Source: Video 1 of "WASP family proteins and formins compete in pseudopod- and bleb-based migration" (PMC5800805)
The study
The authors use single and combined gene knockouts in the amoeba Dictyostelium discoideum to ask what several actin regulators (the WASP family proteins SCAR/WAVE and WASP, and the formin dDia2) each do in cell protrusion and migration.

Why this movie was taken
It is part of the basic description of cells with the WASP gene (wasA) disrupted. Growing (vegetative) cells crawl under a layer of agarose in a gradient of the chemoattractant folate. Left panel, labelled GFP-WASP/wasA-: knockout cells given back GFP-tagged WASP, used as the control. Right panel, labelled wasA-: knockout cells without WASP. Both are shown in greyscale differential interference contrast (DIC); no fluorescence is shown, so the GFP is not visible. There are 60 frames. The frame interval, scale and gradient direction are not given for the movie; stills in the related figure are 20 s apart.

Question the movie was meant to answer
How do the protrusions, cell shape and movement of cells lacking WASP compare with those of control cells during chemotaxis?

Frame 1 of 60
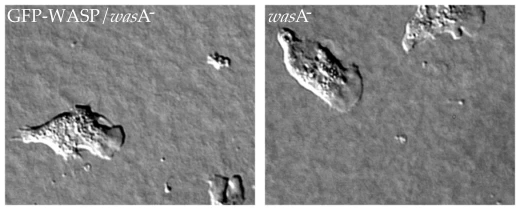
These vegetative Dictyostelium amoebae are flattened between the substrate and agarose and appear polarised for crawling, each with a thin, actin-driven front and a granular body tapering to a rear. Normally, folate binds a G-protein-coupled receptor and biases where the cell protrudes. At the front, SCAR/WAVE activates the Arp2/3 complex, whose branched actin pushes the membrane out, while myosin II helps retract the rear. WASP also activates Arp2/3 and is known from other work to act at clathrin-coated pits; whether it is needed for pseudopods is what this comparison probes.

In this frame, the control cell has a smooth, organelle-free lobe at one end, probably its leading pseudopod, because dense actin excludes vesicles. Its opposite end narrows into fine strands, which are probably retraction fibres still stuck to the substrate. The whole wasA- cell is polarised too, with a broad, clear, rounded front opposite a narrow rear ending in a small knob. So losing WASP has not abolished polarity or a lamellar, pseudopod-like front. The knob may be a poorly retracted uropod, but one cell at one moment cannot show that. Direction and speed are also untested, and DIC cannot separate actin-driven protrusion from a pressure-driven bleb without seeing how the edge advances.

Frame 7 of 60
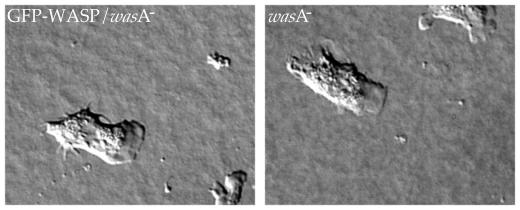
Both genotypes are now crawling: each front extends while the rear is pulled in, so the wasA- cell can protrude and retract without WASP. The control's clear pseudopod advances in small steady steps and broadens across the whole front, while granular cytoplasm flows in behind it. The wasA- front also creeps forward continuously as a clear, blunt sheet. That favours actin polymerisation, probably SCAR/WAVE-driven Arp2/3, over blebbing, which would jump out abruptly.

At the back, the control's tail shortens and loses its longest strands. The wasA- rear travels about as far and its knob is absorbed, which weakens my earlier idea of a poorly retracted uropod. Fine spikes left along its rear flank are probably retraction fibres at lingering adhesions. A neighbouring wasA- cell, however, rounds its trailing tip into a similar knob.

The wasA- cell also swings its axis closer to the control's heading. This could be steering by folate, but the gradient direction is unknown.

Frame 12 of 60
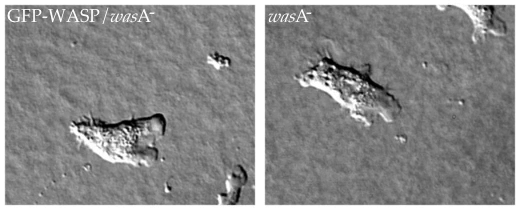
The control's leading edge is splitting into two competing pseudopods, while the cell body keeps moving forward. Its broad front becomes notched mid-edge, and the lobe on one side pushes ahead faster than the other. Probably SCAR/WAVE-driven actin assembly persists in two patches and stalls between them. Splitting an existing front is a common way for Dictyostelium to steer in other work. Its rear advances at least as far as its front and narrows to a point, leaving short retraction fibres on its flanks, so retraction is well coupled to protrusion.

The wasA- cell still extends its clear front steadily, but also grows a ruffled side protrusion from one flank, then a smaller one opposite. WASP is therefore not required to start new protrusions. Its front and rear cover less ground here, perhaps because protrusive effort is divided or the spiky rear flank clings. A rounded tip reappears at its rear, so the knob's earlier absorption was only temporary; impaired uropod retraction remains possible.

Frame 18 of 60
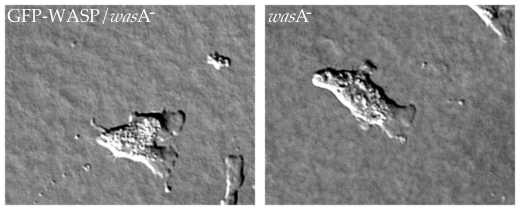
The control cell keeps both daughter pseudopods alive, so neither has yet won. One stalls, ruffles and fills with granules, then pushes a fresh clear lobe out of its corner; the other keeps spreading a thin sheet, and the notch between them deepens, probably because two separate SCAR/WAVE-driven actin patches persist. Its rear still advances quickly and comes to a point, leaving one long retraction fibre and a tiny speck, either a remnant or debris the cell had covered; myosin II contraction is probably breaking these last adhesions.

The wasA- cell keeps moving forward and renews its leading sheet, with one corner drawn out to a nearby particle. The advancing front overtakes the larger, ruffled flank protrusion, which merges into the cell's side and leaves only a small knob. The later protrusion on the opposite flank rounds up but stays fixed on the substrate while the body slides past, so it ends up nearer the rear. Neither redirects the cell.

The wasA- rear loses its spikes and rounds into a smooth knob but still moves forward, less than half as far as the control's. WASP loss therefore has not blocked detachment here; a blunter, slower uropod remains possible from this one cell.

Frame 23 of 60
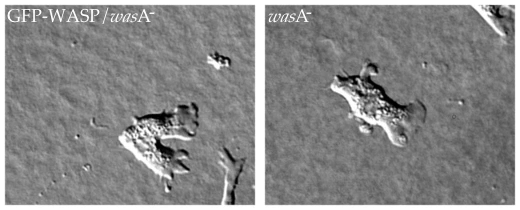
The control cell is turning its split front into two arms. The sheet on each side keeps extending while the notch between them barely moves, and granular cytoplasm fills both. The arms then fray: one breaks into short fingers, while the other briefly splits and its two lobes largely merge again. Actin assembly is probably patchy and competing, with no winner yet. A neighbouring control cell also forks the clear pseudopod it has been extending. The rear advances further than the front, compacting the cell, and its long retraction fibre detaches and stays behind.

The wasA- cell now splits its front too, into a thin fan and a blunter lobe at the corner near the particle, so splitting does not require WASP. The lobe begins to cover the particle, but uptake is not evident. The stub of the overtaken flank protrusion swells into a rounded knob. It and the opposite flank protrusion stay nearly fixed on the substrate. The rear knob sharpens, with fine spikes, and travels about three-quarters as far as the control's rear, so the idea of a slower uropod is weakened but not removed.

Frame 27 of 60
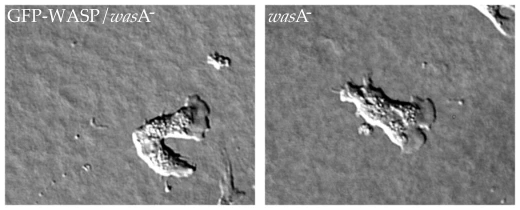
The control cell's two arms are becoming unequal. One arm merges its lobes into a single broad, clear sheet that advances steadily. The other loses its finger nearer the notch and fills with granules to the tip, though that tip still creeps forward more slowly. Probably SCAR/WAVE-driven actin assembly persists in the first arm and wanes in the second, but neither arm has withdrawn. The rear keeps pace and rounds off, bending the cell into a horseshoe.

The wasA- cell maintains both front lobes, each now a clear, rounded sheet. The corner lobe spreads beyond the particle, which stays in place as the cell passes, so crawling over it is more likely than pulling it in. The rear advances about as far as the control's, and the protrusion on the other flank shrinks to spikes, so WASP is not essential for withdrawing it. The knob opposite stays fixed as the body moves past. Its link to the cell is barely resolved, but it stands where the overtaken flank protrusion was, so it is probably that protrusion's adherent stub.

The neighbouring control cell abandons its forked pseudopod, which empties and collapses to thin strands after advancing steadily until now; a control cell can therefore also discard a front whole.

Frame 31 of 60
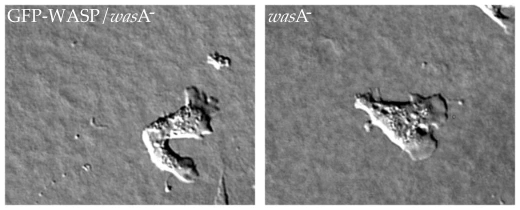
The control cell sustains both arms, because the weaker one rebuilds a front. A clear, rounded lobe swells from that arm's notch-facing side and keeps enlarging while the tip creeps outward. Gradual growth favours renewed, probably SCAR/WAVE-driven, actin assembly, although a bleb that later refills cannot be excluded by DIC. The other arm's broad sheet breaks into separate fingers, suggesting that assembly there has become patchy, and granules advance into its base. The notch barely moves while the rear closes on it, so the bridge joining the arms thins.

The wasA- cell keeps both clear lobes advancing and spreads into a fan-like triangle with a narrow tail. Front and rear move forward together, the rear nearly twice as far as the control's, so slow retraction is not a consistent defect here. Its upper-flank spikes shorten. The knob on the opposite flank shrinks without leaving its place on the substrate, and the body's edge slides along beside it. Its contents are probably drawn back into the cell while its contact with the substrate holds.

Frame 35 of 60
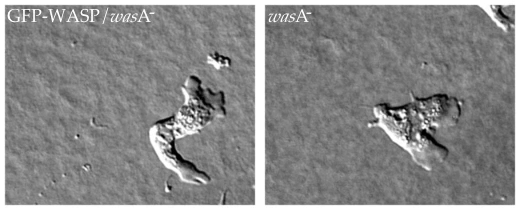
The control cell is shifting its bulk into one arm without giving up the other. In the upper arm, the separate fingers broaden and join into a webbed, scalloped sheet that advances steadily. Granular cytoplasm crowds in behind it, and the arm's notch-facing corner pulls in. The lower arm narrows and loses granules, and its side lobe flattens into the arm, so that lobe did not build a dominant front. Its clear tip still creeps outward, however, suggesting that actin assembly continues there. Contraction near the bend may be driving cytoplasm towards the upper arm, but DIC cannot show this.

The wasA- cell deepens the cleft between its two advancing clear lobes, so it sustains competing pseudopods without WASP. Its rear moves about three times as far as the control's, trailing a thin retraction fibre. The flank knob stays nearly fixed on the substrate and keeps shrinking as the rear catches up with it, and a short stalk joining it to the cell becomes clear. It is therefore a lingering attachment, the last foothold of the earlier flank protrusion.

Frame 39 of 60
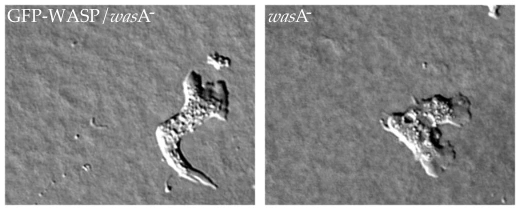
The wasA- cell releases a lingering rear attachment. While the body advances, the small knob left from its earlier flank protrusion stays almost fixed on the substrate and the thin stalk joining it to the rear is drawn out to about a sixth of the cell's length. In the final step of this interval the stalk shortens abruptly, leaving a blunt, prong-tipped rear. This supports the adhesion reading in my last note. Probably tension from the advancing body and myosin II broke the contact, so this cell can detach without WASP, though in a delayed, stepwise way. Both front lobes still advance, and the lower one frays into small fingers along the cleft while granules fill it, so its actin assembly may be becoming patchy.

The control cell strengthens its upper arm: the webbed sheet moves outward, its outer fingers begin to bridge, and granules follow. The lower arm tapers to a spear whose tip still creeps forward, but its broad clear front is gone. Granules now run continuously through the bend into that arm, weakening my suggestion of one-way flow into the upper arm.

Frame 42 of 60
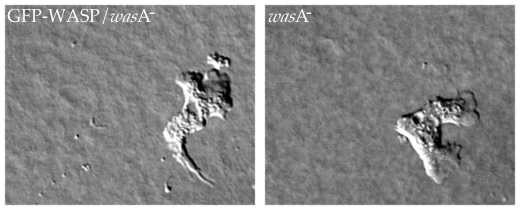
The control cell is now giving up its lower arm, settling the long contest between its two fronts in favour of the upper one. The lower arm thins to a tail-like strand, its granules collect near the bend, and its tip stalls, then draws back slightly. Actin assembly there has probably waned while myosin II contraction empties it, so my earlier suggestion of net flow towards the upper arm gains support again. The upper arm's fingers fuse into a broad clear sheet, but a second lobe spreads beside it. A granule-free, triangular area opens between their bases, either a very thin region or a true gap, and a blunt bulge forms on the notch side.

The wasA- cell still keeps both fronts. The upper clear lobe and the lower tip creep outward as the rear closes faster on the cleft, bending the cell into a chevron. The rear draws in its prongs and moves nearly twice as far as the control's, so retraction remains effective without WASP. As it passes, it uncovers the particle that the corner lobe spread over earlier, still in its old place and with its old outline. The cell therefore crawled over this particle and did not ingest it.

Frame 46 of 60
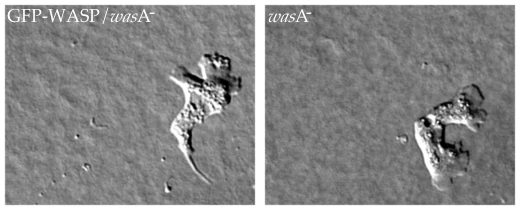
The control cell is turning its abandoned lower arm into a tail and feeding its bulk into the upper fronts. The lower arm narrows to a strand whose tip draws back only slightly, while granules fill the formerly clear base of the upper sheet, fitting myosin II-driven contraction pushing cytoplasm forward. New actin assembly probably drives the clear lobe that then extends beyond this granular region. The lobe on the opposite side also draws out to a clear corner, so the upper arm is still split, and the granule-free triangle persists. Another lobe reaches a granular clump that has lain motionless ahead of the cell since the start. The lobe spreads around the clump without moving it, which could be contact, overlap or the start of engulfment.

The wasA- cell maintains both fronts. Its lower arm broadens and grows a rounded clear lobe, so the patchy edge seen there earlier did not mean that this front was failing. Its upper front extends too and its edge notches. The rear moves forward smoothly, about twice as far as the control's, and leaves the uncovered particle behind, so rear retraction is still effective without WASP.

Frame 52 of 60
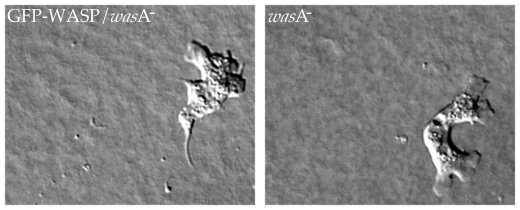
The control cell now has a clear front-rear axis: the abandoned lower arm acts as a tail. Its strand shortens steadily and its tip, which barely moved before, is pulled well towards the body, probably by myosin II as adhesions let go. The lobe on the far side of the upper arm from the clump also loses its clear corner and shrinks to a fine, probable retraction fibre. Meanwhile a clear lobe spreads from the upper front past the granular clump. The clump keeps its place while the sheet surrounds it and fills with granules, so the cell is probably crawling over or around it; DIC cannot separate this from early uptake. The granule-free triangle shrinks and disappears, which fits a thin region refilling, though a closing gap is possible.

The wasA- cell still has no winning front. Its arms diverge and the cleft opens into a smooth bay, bending the cell into a crescent. Each arm now ends in two clear lobes, the lower splitting gradually around a new notch, so repeated splitting occurs without WASP. Its rounded rear keeps advancing without a long tail. This cell's unresolved contest could reflect chance rather than WASP loss, since the control also stayed split for a long time.

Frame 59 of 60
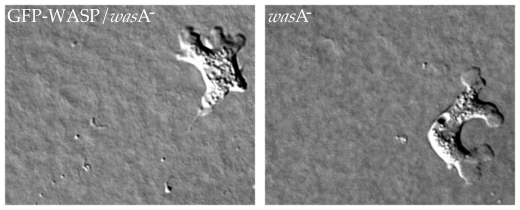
The control cell completes its turn: it rebuilds its front along the upper edge and pulls in the tail. A clear, rounded lobe rises quickly from a small spike beside the surrounded clump, then enlarges gradually and splits around a new notch. The slow enlargement favours actin assembly, although a bleb could have started it. The neighbouring side stops protruding and tightens into a straight edge with a sharp corner. The clump keeps its place inside the cell's outline for most of this interval, then can no longer be told from the cell's own granules; it may be covered, taken up or broken up. Meanwhile the tail strand shortens and thins, probably through myosin II contraction and adhesion release.

The wasA- cell also prunes protrusions. One lower lobe shrinks to a knob and then a spike, while the lobe next to it spreads, and the upper arm's inner lobe swells into a broad, clear sheet. WASP is therefore not needed to withdraw a losing pseudopod, though both main arms persist. Its rear moves only slightly, less than the control's, but this may reflect divided fronts rather than a retraction defect.

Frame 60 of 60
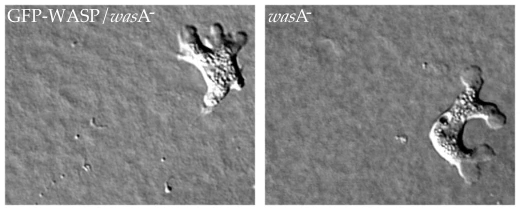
The control cell keeps converting its split upper edge into a front while releasing its tail. Its three clear lobes inch outward and separate into blunt fingers, so actin assembly is probably still divided among them. The thin tail strand is almost gone in this single step, leaving a short, blunt rear, which fits release of a last adhesion followed by elastic or myosin II-driven recoil. The sharp side corner also draws in and rounds.

The wasA- cell still protrudes from both arms. Its uppermost lobe fills in a ragged flank and becomes a smooth, rounded sheet, while the other clear lobes creep only slightly. The small spike on its lower rear flank is absorbed, completing a local withdrawal without WASP, but the rear itself barely moves.

Over the whole movie, this cell extends, splits and retracts pseudopods without WASP. Its persistent two-armed shape could be a subtle defect or chance; one cell per genotype cannot decide, and chemotactic accuracy remains untested without the gradient direction.

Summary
Both cells crawl by extending thin, granule-free pseudopods and drawing granular cytoplasm and a rear behind. SCAR/WAVE-driven Arp2/3 actin probably powers the fronts, with myosin II and adhesion release retracting the rear; DIC shows neither.

The control splits its front by frame 12 and holds two arms through frame 39. It converts the lower arm into a tail from about frame 42, turns, and retracts that tail almost fully by frame 60. The wasA- cell starts polarised, grows flank protrusions by frame 12 and splits its front by frame 23. Its arms diverge into a crescent that persists to frame 60. It covers a particle by about frame 22 and uncovers it in place from about frame 40. The control spreads over or around a stationary granular clump from about frame 44. No real-time interval is given.

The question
The movie answers partly. The wasA- cell makes, splits and withdraws clear, gradually advancing pseudopods much like the control's (frames 7–31 and 52–60). Its rear lags at first (frames 12–23), then outruns the control's (frames 27–46). The two net displacements differ by about 4%, each roughly 1.4 cell lengths, if the panels share scale and timing. The control slows while split and then turns; the wasA- path is straighter. WASP is therefore not essential here for pseudopods or crawling.

The shapes differ late: the control's outline is most indented near frame 39 and then regains one main axis, whereas the wasA- cell is most indented at the end (frames 52–60). One main cell per genotype cannot show a subtle defect. Other work finds wasA- cells slower, with poor rear retraction and an enlarged rear that holds active Rac and SCAR/WAVE (PMC6926487); this cell shows only small, passing rear knobs. Without the gradient direction, chemotactic accuracy is unanswered.

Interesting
1. The wasA- cell keeps two arms from frame 23 to 60. WASP is known to help confine active Rac to the front (PMC6926487), so competing fronts might resolve less well without it. Chance is equally plausible: this control stayed split for a long time, and a wild-type cell in the paper's Video 2 also becomes two-armed. Low confidence. Measure split lifetimes in many cells, with active Rac and SCAR/WAVE reporters.

2. A flank protrusion begun by frame 9 is overtaken by the front and leaves a knob fixed on the substrate. The knob swells, shrinks, is drawn out on a stalk and is released abruptly by frame 39. This suggests a swept-back pseudopod that keeps its adhesion. I am fairly confident of the attachment, but not that WASP loss causes its persistence, since the control also leaves a retraction fibre and a slow tail. Image adhesion, actin, Rac and myosin II reporters, and score how long swept-back protrusions last in both genotypes.

3. The wasA- cell crawls over a particle and leaves it unchanged (frames 18–46). The control's clump stays in place while the cell surrounds it, and becomes indistinct after about frame 56; it could be covered, taken up or broken up. Confidence is high for the first and low for the second. Test with labelled particles, a membrane marker and confocal stacks.

